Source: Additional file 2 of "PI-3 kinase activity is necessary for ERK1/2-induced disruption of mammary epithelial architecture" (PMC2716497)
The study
The authors grow MCF-10A human mammary epithelial cells on reconstituted basement membrane, where they form hollow spheres called acini. They switch on the Raf-MEK1/2-ERK1/2 pathway in formed acini and use pharmacological inhibitors to test which signalling pathways affect how the cells respond.

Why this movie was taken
It is the activated condition without inhibitor, in a set with an untreated control and an inhibitor-treated acinus. The cells carry Raf:ER, a Raf kinase domain fused to a modified estrogen receptor domain that is activated by 4-hydroxytamoxifen (4-HT). The acinus was grown for about 10 days, then given 100 nM 4-HT. Nuclei are labelled with H2B:GFP (white); nothing else is labelled. Single panel, spinning disk confocal, 40x objective; several z-slices were recorded, and whether this is one slice or a projection is not stated. Images every 30 min for 20 h, starting 20 h after treatment (a figure legend says 24 h). No printed clock or scale bar.

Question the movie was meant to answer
What do the cells of a formed acinus do, and how are their nuclei arranged over time, after Raf:ER is activated?

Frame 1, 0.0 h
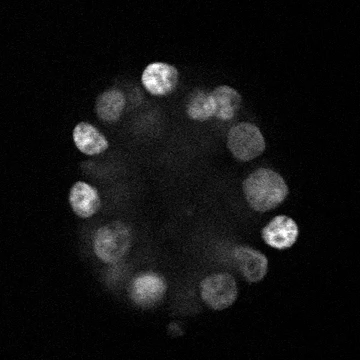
The acinus is a closed single layer of mammary epithelial cells around a lumen, and 20 h or more after 4-HT it still has that architecture. About 13 distinct nuclei form one ring, and none lies in the interior, which fits a cleared lumen, although unlabelled cytoplasm, membranes and matrix cannot be seen. The faint nuclear haze inside the ring probably comes from cells of the shell above or below focus.

In other work, MCF-10A cells build this structure by proliferating, anchoring their basal side to the basement membrane, and clearing the matrix-deprived inner cells by apoptosis. By about day 10 most cells are growth-arrested, held in place by cell-cell junctions and integrin adhesion. Here 4-HT releases the Raf kinase domain from inhibition by its receptor fusion, so Raf drives MEK1/2 and then ERK1/2 in cells that had settled. ERK can promote division, survival and motility, and the movie asks which of these alter the layer.

The H2B:GFP-labelled chromatin is in interphase, with smooth nuclear outlines and no condensed mitotic plates. Nuclei differ in brightness, probably through reporter level and focal depth. Two overlap at one site, perhaps close neighbours at different depths. A small dim body outside the ring could be a nuclear fragment or an out-of-focus nucleus. One frame cannot show whether the cells are moving.

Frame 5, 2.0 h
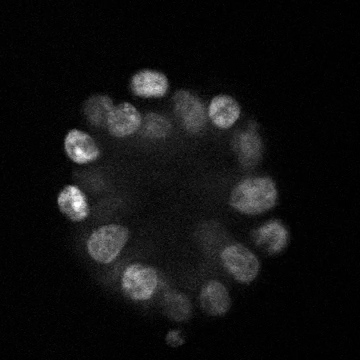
The epithelial cells are shifting relative to their neighbours, but the layer stays closed around its lumen. Most of the ring drifts together, which is probably whole-acinus or stage movement, so only changes relative to neighbours count. At one site, beside the topmost cell, a faint nucleus sharpens within an hour, overlaps its neighbour, then moves slightly lumenward. A third nucleus resolves just inside it, and another appears near the base of the ring, while one on the opposite shoulder blurs.

The extra nuclei probably come from shell cells moving into focus. They were already present as haze, and no mitotic figure is seen, so division is unlikely. Because some nuclei sharpen while others fade, uniform focus drift alone is a poor explanation; tilting of the acinus or individual cell movement could both do it. ERK-driven motility is plausible, but these inner nuclei do not yet show lumen entry. Nuclear outlines also change, suggesting cells turning or being squeezed. The small outer body persists and stays beside the acinus.

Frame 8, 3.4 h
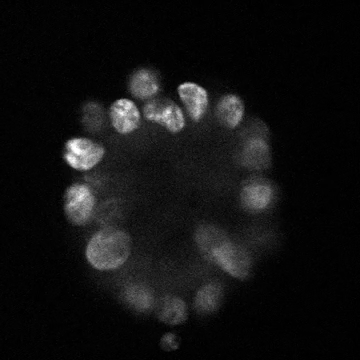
The epithelial cells are now changing nuclear shape as well as position, while the lumen stays clear of in-focus nuclei. Just inside the topmost cell, the nucleus that was haze at 2.0 h sharpens into an oval with a dark centre, then within half an hour becomes indented and almost two-lobed. Its neighbour narrows into a wedge pointing lumenward. Its chromatin stays textured, without a metaphase plate or separating masses, so squeezing between cells is likelier than division; two overlapping nuclei remain possible.

Several nuclei near the top sharpen while those at the base and on one flank blur, and one flank nucleus almost vanishes. That gradient strengthens the case for tilting or rotation of the acinus. Yet the topmost nucleus dims as those just inside it sharpen, which a simple tilt explains less well. Some cells are therefore probably moving independently within the layer, perhaps through ERK-driven changes in actomyosin and adhesion, which are unlabelled here.

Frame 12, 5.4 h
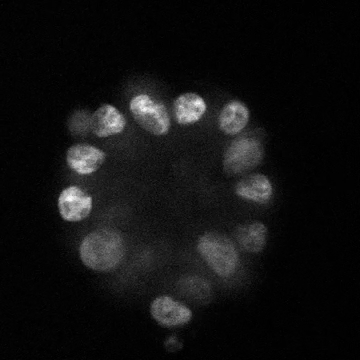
The epithelial cells keep shuffling within a single layer, and their nuclei deform and recover as they pass one another. The indented nucleus near the top smooths into an oval within half an hour, rounds up by about 4.4 h, then elongates again. It stays one body with textured interphase chromatin, so division is ruled out here and the two-overlapping-nuclei reading at 3.4 h now looks unlikely. Its wedge-shaped neighbour also rounds, while the next cell along briefly becomes pointed. Such reversible changes suggest transient squeezing or turning, probably from the cells' own actomyosin and their neighbours.

The outermost top nucleus fades out of the plane as the cells inside it take over the rim. At the base, one nucleus sharpens while those flanking it blur, which weakens the case for simple tilting and favours individual movement, though rotation may contribute. A nucleus also resolves on the lower flank, outside an oval one. The lumen stays empty of in-focus nuclei: movement so far does not mean filling.

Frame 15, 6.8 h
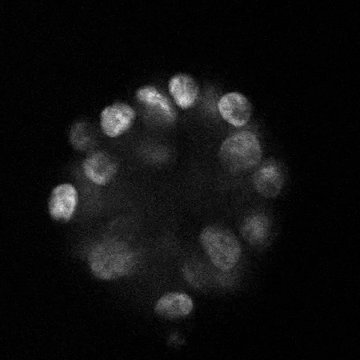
The epithelial cells now move radially as well as around the shell, so neighbours no longer sit evenly along the rim. After allowing for a slight shared drift, one flank cell and the topmost cell carry their nuclei outward by roughly a third to half a nuclear diameter, the topmost mostly in the last half hour. The cell above the flank cell moves lumenward instead. Opposite displacements of neighbours favour individual movement over rotation alone, though tilt of a curved shell may add to it. ERK-driven changes in contractility and adhesion could be responsible, but protrusions and matrix invasion cannot be seen.

Beside the topmost cell, one nucleus concentrates its H2B signal into a curved band along its outer side. The dimmer remainder persists and no daughters separate, so a folded or tilted nucleus is likelier than a metaphase plate. A diffuse nucleus also appears inside the ring below it. It never sharpens, so it is probably a shell cell out of focus; lumen entry is possible but not shown.

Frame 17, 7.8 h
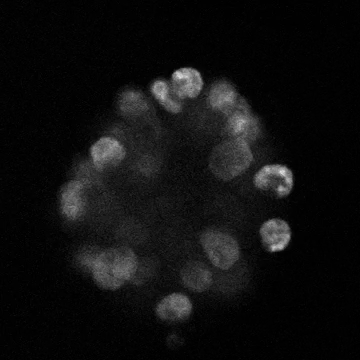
The epithelial cells in the upper half of the acinus now travel around the layer together. Those on one shoulder climb toward the top by roughly half a nuclear diameter, those at the top edge the same way, and those on the opposite shoulder descend. The basal cell and its oval neighbour barely move, so simple in-plane rotation of the whole acinus does not explain this. ERK-driven migration coordinated through junctions is plausible.

Two cells on the descending side also move outward and sharpen, while the opposite flank cell moves inward and blurs. Cells crossing the focal plane as the shell rolls could produce that pairing, so outward movement here is not evidence of invasion.

The banded nucleus narrows, then becomes two-lobed against the topmost nucleus. Its lobes lie along the band rather than separating across it, which argues against anaphase and for squeezing. The dimmer material beside it fades, so it may have belonged to another nucleus. Nuclei newly overlap on the lower flank, but none comes into focus in the lumen.

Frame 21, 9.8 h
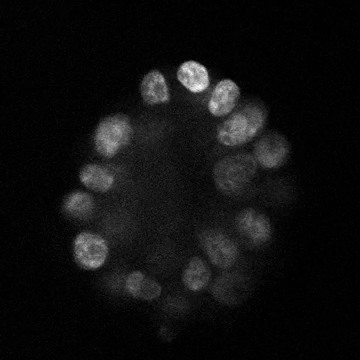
The epithelial cells keep migrating within the shell, and they now exchange places as well as drift. From about 8.3 h the topmost cells glide around the rim by most of a nuclear diameter while a flank cell climbs after them, reversing the 7.8 h drift there. The reversal is only partial: on the far shoulder one cell still climbs the old way, by about 0.4 diameter over these 2 h, so two currents now converge near the top. The dim nucleus just inside the climbing flank cell moves the other way, so those cells slide past each other. The rest of the far flank hardly circulates. Opposite movements in one layer argue strongly against whole-acinus rotation.

Lower on the climbing flank, one rim nucleus fades while another, faint inside the ring at 8.3 h, sharpens and moves outward to the rim. It is probably a shell cell rolling toward the focal plane, rather than one leaving the lumen. The clustered nuclei on the opposite lower flank spread along the rim, and the basal one blurs.

A nuclear streak and an indentation come and go without daughters separating, suggesting folding or squeezing. ERK-driven motility with junctions remodelling but holding would fit; the lumen remains free of sharp nuclei.

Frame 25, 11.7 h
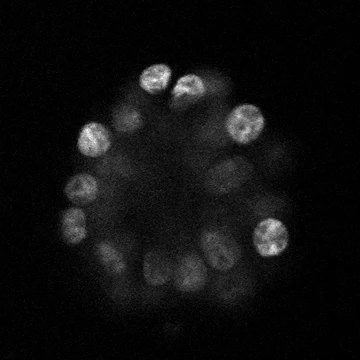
The epithelial cells now stream around much of the shell in one direction, but at first one cell runs against them. Over about 2 h, cells on one shoulder climb toward the top and those at the top travel over it by roughly a nuclear diameter or more, while cells lower on the flank beyond descend. The opposite lower flank and its large inner nucleus barely circulate, so collective migration through intact junctions remains likelier than rigid rotation.

At the head of the far flank, one broad nucleus resolves into two by 10.2 h, and they separate by 10.7 h. Both are full-sized with interphase texture, so overlapping cells sliding apart is likelier than division, although 30-min sampling could miss a short mitotic phase. They separate because the upper one climbs by about a nuclear diameter against the stream, until it lies beside the leading oncoming nucleus, which narrows and dims. By 11.7 h the climber has probably blurred and lies inside the rim; leaving focus explains this as well as lumen entry. The oncoming cells then take over this part of the rim, so the earlier mixed movement gives way to one main direction.

On the slow flank, one cell moves outward by about half a nuclear diameter and sharpens but stays beside the shell, so invasion is not shown.

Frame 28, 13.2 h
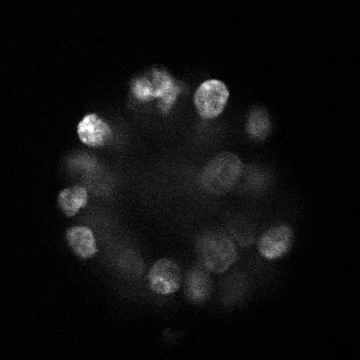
The epithelial cells keep streaming in the 11.7 h direction, now unevenly enough to crowd together. The shoulder cell climbs by more than a nuclear diameter in 1.5 h, and the nucleus following it sharpens at the rim. On the far side, the middle cells of the descending flank move down by about a third of a diameter, but the cell at its head climbs by about a quarter, against the stream. The space between them widens by over half a diameter, and a faint nucleus appears at the rim in this gap, probably intercalating or coming into focus. The lower cell on the slow flank barely circulates. Opposite movements of neighbours favour migration within the layer over rigid rotation.

At the top, the trailing cell catches the one ahead, and by 13.2 h their chromatin forms a two-lobed mass with a point toward the lumen. The two nuclei were separate beforehand, so overlap and squeezing are likelier than division. On the descending flank, one nucleus becomes notched, suggesting local pressure.

The large oval nucleus inside the climbing flank gains a clearer edge, with a blurred nucleus now outside it. It could be a cell displaced lumenward, but a shell cell lying partly out of focus remains possible; the central lumen is still clear.

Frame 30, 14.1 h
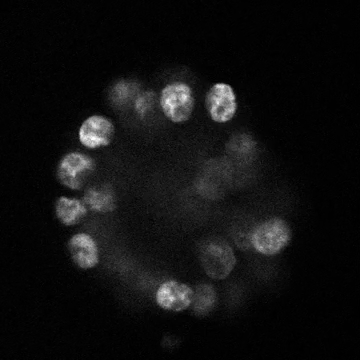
The streaming now carries the leading cells faster than those ahead of them, so the layer crowds on the descending side and thins on the climbing shoulder. Two shoulder cells travel over the top by at least a nuclear diameter in about an hour, and a blurred nucleus climbs behind them, leaving few sharp nuclei on that shoulder. The descending flank barely circulates once a small shared drift is discounted, which argues again for migration within the layer over rigid rotation. Uneven traction or junctional resistance, downstream of ERK, could cause the jam.

At the top, the two-lobed mass resolves into two dim nuclei leaving focus, supporting overlap. On the descending flank, the intercalating nucleus sharpens at the rim, while another sharpens just inside its notched neighbour. That local two-deep arrangement could be crowding or shell curvature. The basal cell moves outward but stays beside its neighbour, so invasion is not shown.

The large oval inner nucleus blurs as it shifts slightly lumenward, favouring a shell cell leaving focus over lumen entry.

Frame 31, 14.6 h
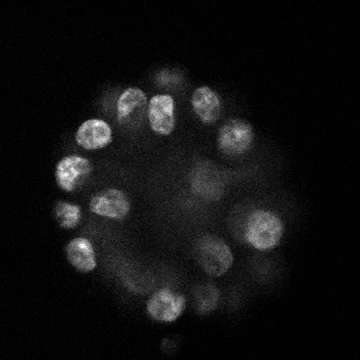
Cells now begin to leave the single-file rim on the side where the layer crowded at 14.1 h. On the descending flank, the nucleus inside its notched neighbour moves lumenward by about a third of a nuclear diameter and sharpens, leaving a gap between them. Crowding could have pushed it, but no force is reported here. A shell cell leaving focus should blur as it shifts inward, so curvature explains this less well than real displacement. The cell may still reach the basement membrane through unlabelled cytoplasm, and the central lumen stays clear of sharp nuclei, so filling is not shown.

Streaming continues over the top, by roughly half a nuclear diameter. The leading nucleus narrows into a block against the one ahead, probably squeezed; that dim nucleus regains focus, so it was not simply leaving the plane at 14.1 h. A blurred nucleus brightens outside them, either a shell cell nearing focus or one displaced outward.

The follower sharpens, partly refilling the climbing shoulder. No mitotic figure is visible, so ERK-driven motility remains likelier than proliferation as the source of crowding.

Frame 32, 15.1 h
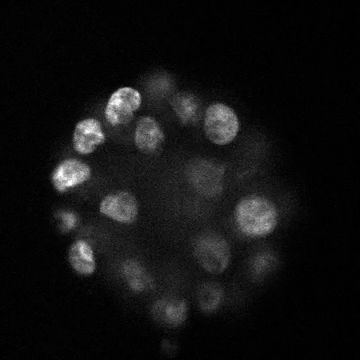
A second cell now moves lumenward next to the crowded part of the rim, while streaming continues behind it. The squeezed leading cell at the top is probably the one that moves inward by roughly two-thirds of its nuclear length in half an hour, ending as an oval just inside the cell ahead. That neighbour shifts slightly outward and is notched on the side facing it, as if one slipped under the other. The follower cells advance by about half a nuclear diameter, so pressure from behind is plausible, with ERK-driven contractility or weakened matrix adhesion possible causes.

On the descending flank, the earlier displaced nucleus moves lumenward again, by about a quarter of a diameter, and stays well defined, widening its gap from the rim. Real displacement into former lumen space would look like this; so could an oblique cut or a projection through the curved shell. Basal contact cannot be seen and the centre still holds no sharp nucleus.

Near the base, a hazy nucleus sharpens as the basal one blurs, probably shell cells crossing focus. No mitotic figure appears.

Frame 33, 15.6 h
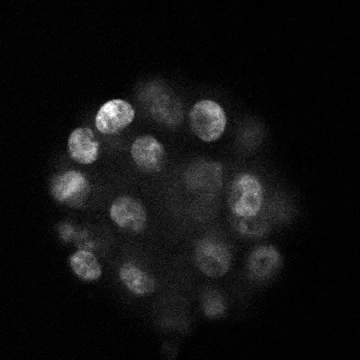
The two inner cells continue lumenward while the layer streams behind them. After discounting a slight shared drift, each nucleus moves inward by about a third of a diameter, the one near the top and the one inside the descending flank alike. Both stay well defined. Crowding from the stream could be driving them, and former lumen space may be narrowing; yet unlabelled cytoplasm could still tether them to basement membrane, and a plane that is not quite equatorial, or a projection, would also place shell nuclei here.

As the upper cell withdraws, its rim neighbour loses its notch and becomes a smooth oval, supporting reversible squeezing, while the next cell down becomes more indented.

Streaming persists on the climbing side: a large round flank nucleus probably climbs by about two-thirds of a diameter and elongates, exposing a dimmer nucleus beneath it. Their unequal sizes and interphase texture favour overlap sliding apart over division. ERK-driven motility with loosened adhesion remains plausible; the basal nucleus fading is probably focus loss.

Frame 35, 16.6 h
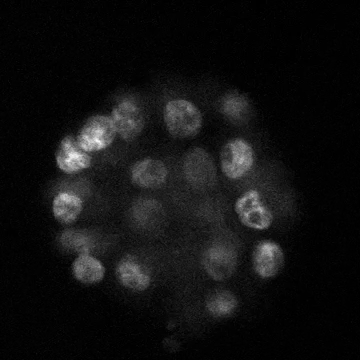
The epithelial cells keep streaming, and the descending shoulder is now packed tighter. The climbing-flank cell rises by about a nuclear diameter, the top cell moves over by about two-thirds, and a hazy nucleus ahead of it advances into focus. Three nuclei now touch on the descending shoulder, and the lower one becomes angular, probably compressed. Cells near the base hardly circulate, which still favours migration over rigid rotation.

The two inner nuclei move another half-diameter or so toward the centre. The upper one dims but keeps an outline, while the lower one blurs markedly from 16.1 h. The lower cell at least may therefore be travelling over the curved cap of the shell rather than entering the lumen, so lumen filling remains unproven.

On the climbing flank, the formerly overlapped nucleus sharpens into a lobed body with dark, probably nucleolar, holes. That texture indicates interphase, and no mitotic figure is visible, so ERK-driven motility remains the likelier driver.

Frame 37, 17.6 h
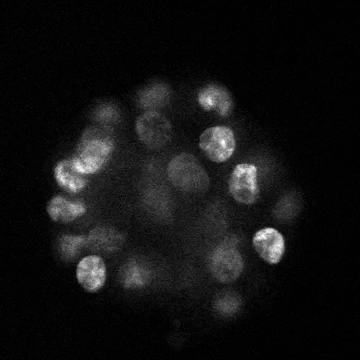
The epithelial cells keep streaming, and near the top and climbing shoulder the shell now looks two nuclei deep. The topmost cell advances by almost a nuclear diameter but lies inside a hazy nucleus newly resolved at the rim. The indented, sharpening nucleus on the climbing shoulder similarly lies outside a rounded one, and another haze resolves outside the flank. Stacking from crowding is plausible, but shell cells entering focus could look alike. Sharp nuclei beside the base barely circulate, so rigid rotation remains unlikely.

The upper inner nucleus loses its outline by 17.1 h, as the lower one had, so it too may have passed over the shell's cap. Yet a large oval nucleus inside the climbing shoulder gains a clearer edge while moving about a third of a diameter toward the descending side, so lumen entry remains open.

On the descending flank, one rounded nucleus becomes elongated and pinched, probably squeezed. No daughters separate; ERK-driven motility still fits better than division.

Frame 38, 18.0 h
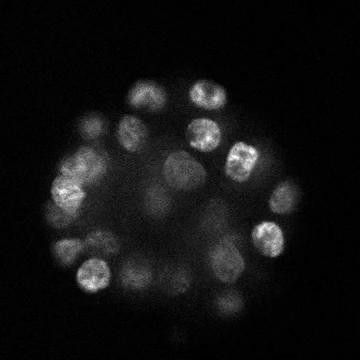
The epithelial cells keep streaming, and the two-deep arrangement near the top now looks more like real stacking than haze. Both outer nuclei there sharpen while the nuclei inside them stay well defined, so cells at two radial positions are in focus together; an oblique cut through the shell or a projection could still mimic this. The inner cell at the top advances by about two-thirds of a nuclear diameter while its outer neighbour moves about a fifth, so the cells are sliding past each other, probably by remodelling junctions.

On the climbing flank, one cell also rises by about two-thirds of a diameter, and the hazy nucleus outside it sharpens as it climbs. On the descending flank, a bright nucleus slides down over the pinched one, which dims without separating daughters, supporting squeezing and overlap. The nuclei near the base barely circulate.

The large inner oval nucleus hardly moves or sharpens, so lumen entry remains unproven. ERK-driven motility still fits; no mitotic figure is visible.

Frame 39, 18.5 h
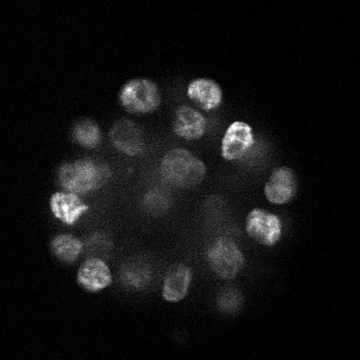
The epithelial cells keep streaming, with inner cells overtaking outer ones. At the top, the inner cell advances by over half a nuclear diameter, slipping from beneath its outer neighbour to just ahead of it and narrowing the gap between them; that neighbour barely advances and becomes pointed toward it. Both inner nuclei near the top now dim, one markedly, so they may be leaving focus over the curved shell, which makes my 18.0 h case for stable stacking too strong.

On the climbing side, the shoulder cell rises by about two-thirds of a diameter and elongates, and the two behind it rise by about a third. On the descending flank, the bright nucleus drops by nearly half a diameter and gains a sharp lumenward point, probably squeezed, while the pinched nucleus below is no longer resolved. Most nuclei near the base hardly circulate, though one sharpens, probably entering focus.

The large inner nucleus stays in place but becomes notched, so folding or overlap is likelier than division. ERK-driven motility still fits.

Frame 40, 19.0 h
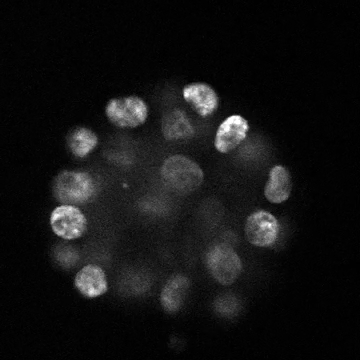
The epithelial cells keep streaming, and the queue is tightening again. After discounting a small shared drift, the bright cell on the climbing shoulder advances by about 0.4 nuclear diameter, closing on the nearly stationary cell ahead. The leading cell near the top moves a similar distance onto the descending shoulder, nearing the next nucleus and becoming two-lobed. Its lobes do not separate and its texture remains interphase, so squeezing is likelier than division.

The pointed nucleus on the descending flank rounds up, and the notched inner nucleus smooths into one oval, supporting reversible deformation or an overlap that has resolved. ERK-driven actomyosin and junction remodelling could do this, though neither is labelled.

Both inner nuclei near the top fade further, one to haze and the other to a dim triangle, further weakening the case for stable stacking. The large inner oval merely follows the drift, so lumen entry remains unproven. A tiny H2B-positive speck sharpens inside the ring; it could be a chromatin fragment, but one speck does not establish apoptosis.

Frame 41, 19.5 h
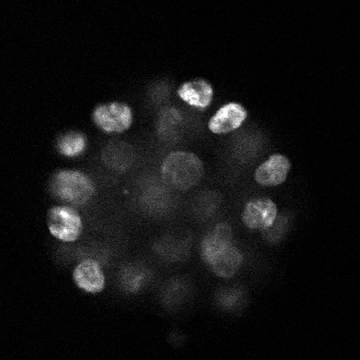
The epithelial cells are still streaming at 19.5 h, in the same direction and unevenly. After allowing for a small shared drift, three cells on the climbing side rise by about a third of a nuclear diameter. The bright shoulder nucleus turns and closes on a topmost cell that barely advances, so crowding persists there. Two cells on the descending shoulder move down and outward by a similar amount, opening a gap behind them. The two-lobed leader regains a blocky single outline, supporting reversible squeezing.

On the lower climbing flank, one oval resolves into overlapping nuclei. Their outlines cross and the signal is brighter where they overlap, so superimposed interphase nuclei are likelier than division.

The large inner nucleus rounds up but stays put, and other inner nuclei remain hazy, so lumen filling is unproven. So far, movement within a closed shell is clearer than proliferation or invasion. ERK-driven motility fits, but attributing it to Raf:ER needs the untreated and inhibitor-treated acini.

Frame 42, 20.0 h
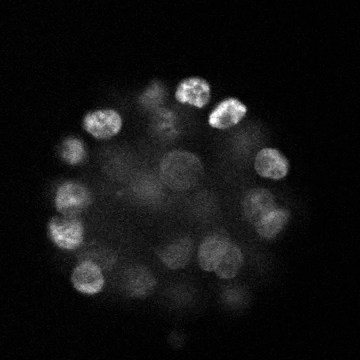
The epithelial cells are still streaming around the shell in the last frame. The shoulder and flank cells on the descending side now travel by a fifth to a third of a nuclear diameter, while the cell below them barely moves, so the lower queue tightens. On the climbing side, the leading cells shift by about a fifth or less. This uneven movement still favours migration with junction remodelling over rigid rotation.

In the gap behind the descending shoulder, a hazy nucleus sharpens and follows, either intercalating or entering focus. On the climbing flank, an outer nucleus sharpens as the one overlapping it dims, probably cells at different depths crossing focus. The lower overlapping pair persists as two full-sized interphase outlines, supporting superposition over division.

A nucleus inside the base sharpens, but a curved shell could explain it, and the large inner oval stays put. Motility within a closed shell remains the clearest response; lumen filling, invasion and dependence on Raf:ER are not established by this acinus alone.

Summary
The acinus is a closed epithelial shell whose cells, normally settled by day 10, are held by basement-membrane adhesion and cell-cell junctions. 4-HT frees Raf:ER to drive MEK1/2 and ERK1/2, which in other work can promote motility, survival and division.

At 0 h about 13 nuclei formed a nearly single-file ring. By 2-5.4 h cells shifted relative to neighbours and their nuclei deformed and recovered. At 7.8 h the upper cells circulated together; from about 8.3 h those at the top and one flank reversed, while a cell on the far shoulder kept the old direction until about 10.7 h, so two currents met. The cells then streamed mainly one way until 20 h, with local exceptions. Median nuclear speed rose from about 0.13 to 0.5 nuclear diameter per hour, peaking at about 14-17 h. Cells near the base and on one lower flank lagged, so rigid rotation explains this poorly. Faster cells crowded slower ones at 13.2-15.6 h and nuclei moved inward, but several later blurred, so they may have travelled over the shell's cap. By 17.6-20 h nuclei lay at several radial positions, and the outline had become rounder (length to width about 1.16 at 0 h, 1.05 at the end). No clear mitosis appeared. ERK-driven actomyosin and adhesion remodelling probably underlies the movement, but neither is labelled.

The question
The movie answers this largely for movement. Cells of a formed acinus move and change neighbours while the closed round architecture persists: compare 0, 7.8, 14.6 and 20.0 h, with the strongest streaming at about 12-18.5 h, when cells over the top covered roughly 15-20 degrees of the rim per hour. In the untreated companion acinus, nuclei mostly stay in place, with a median of only about 0.03-0.04 nuclear diameter per hour after the first 3-4 h. An acinus given 4-HT plus the PI3-kinase inhibitor LY294002 also becomes almost still. Sustained movement therefore goes with Raf:ER activation and is absent with that inhibitor, though there is one acinus per condition and ERK activity is not reported.

The nuclear arrangement changes from an even ring to crowded, overlapping nuclei at several radial positions (14.6, 17.6 and 20.0 h). Whether the lumen fills remains unresolved: inner nuclei could belong to the curved shell, and both companion acini also show nuclei inside the ring without streaming. Invasion is not shown, and rare or out-of-plane division cannot be excluded.

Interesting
1. The streaming reverses once, first over the top and one flank while a cell on the other shoulder still climbs against it, then keeps one main direction while part of the shell lags. Cells may share polarity through junctions, with locally stronger matrix adhesion slowing some. In rotating Drosophila egg chambers, actomyosin at the basal cell surface breaks symmetry before the cells move together (PMC5720821). I am fairly sure of the uneven streaming, less of the cause. Three-dimensional tracking with membrane and integrin labels, plus E-cadherin or integrin blockade, would test it.

2. Nuclei become indented, pointed or two-lobed, then recover (3.4-5.4, 15.1-15.6 and 18.5-19.5 h). Crowded cells probably squeeze one another. Deformation is well supported, though overlap explains some cases. Actomyosin inhibition and lamin imaging in three dimensions would test squeezing.

3. Large, dim nuclei occur beside smaller, bright ones, including on the rim at 0 h; a large one lies well inside it at 17.6-20.0 h. They could be flattened cells seen face-on, cells with more DNA, or, for the inner one, a displaced cell. The size difference is clear, its meaning uncertain. Full z-stacks with DNA quantification, a cell-cycle reporter and basal-membrane labelling would separate these.

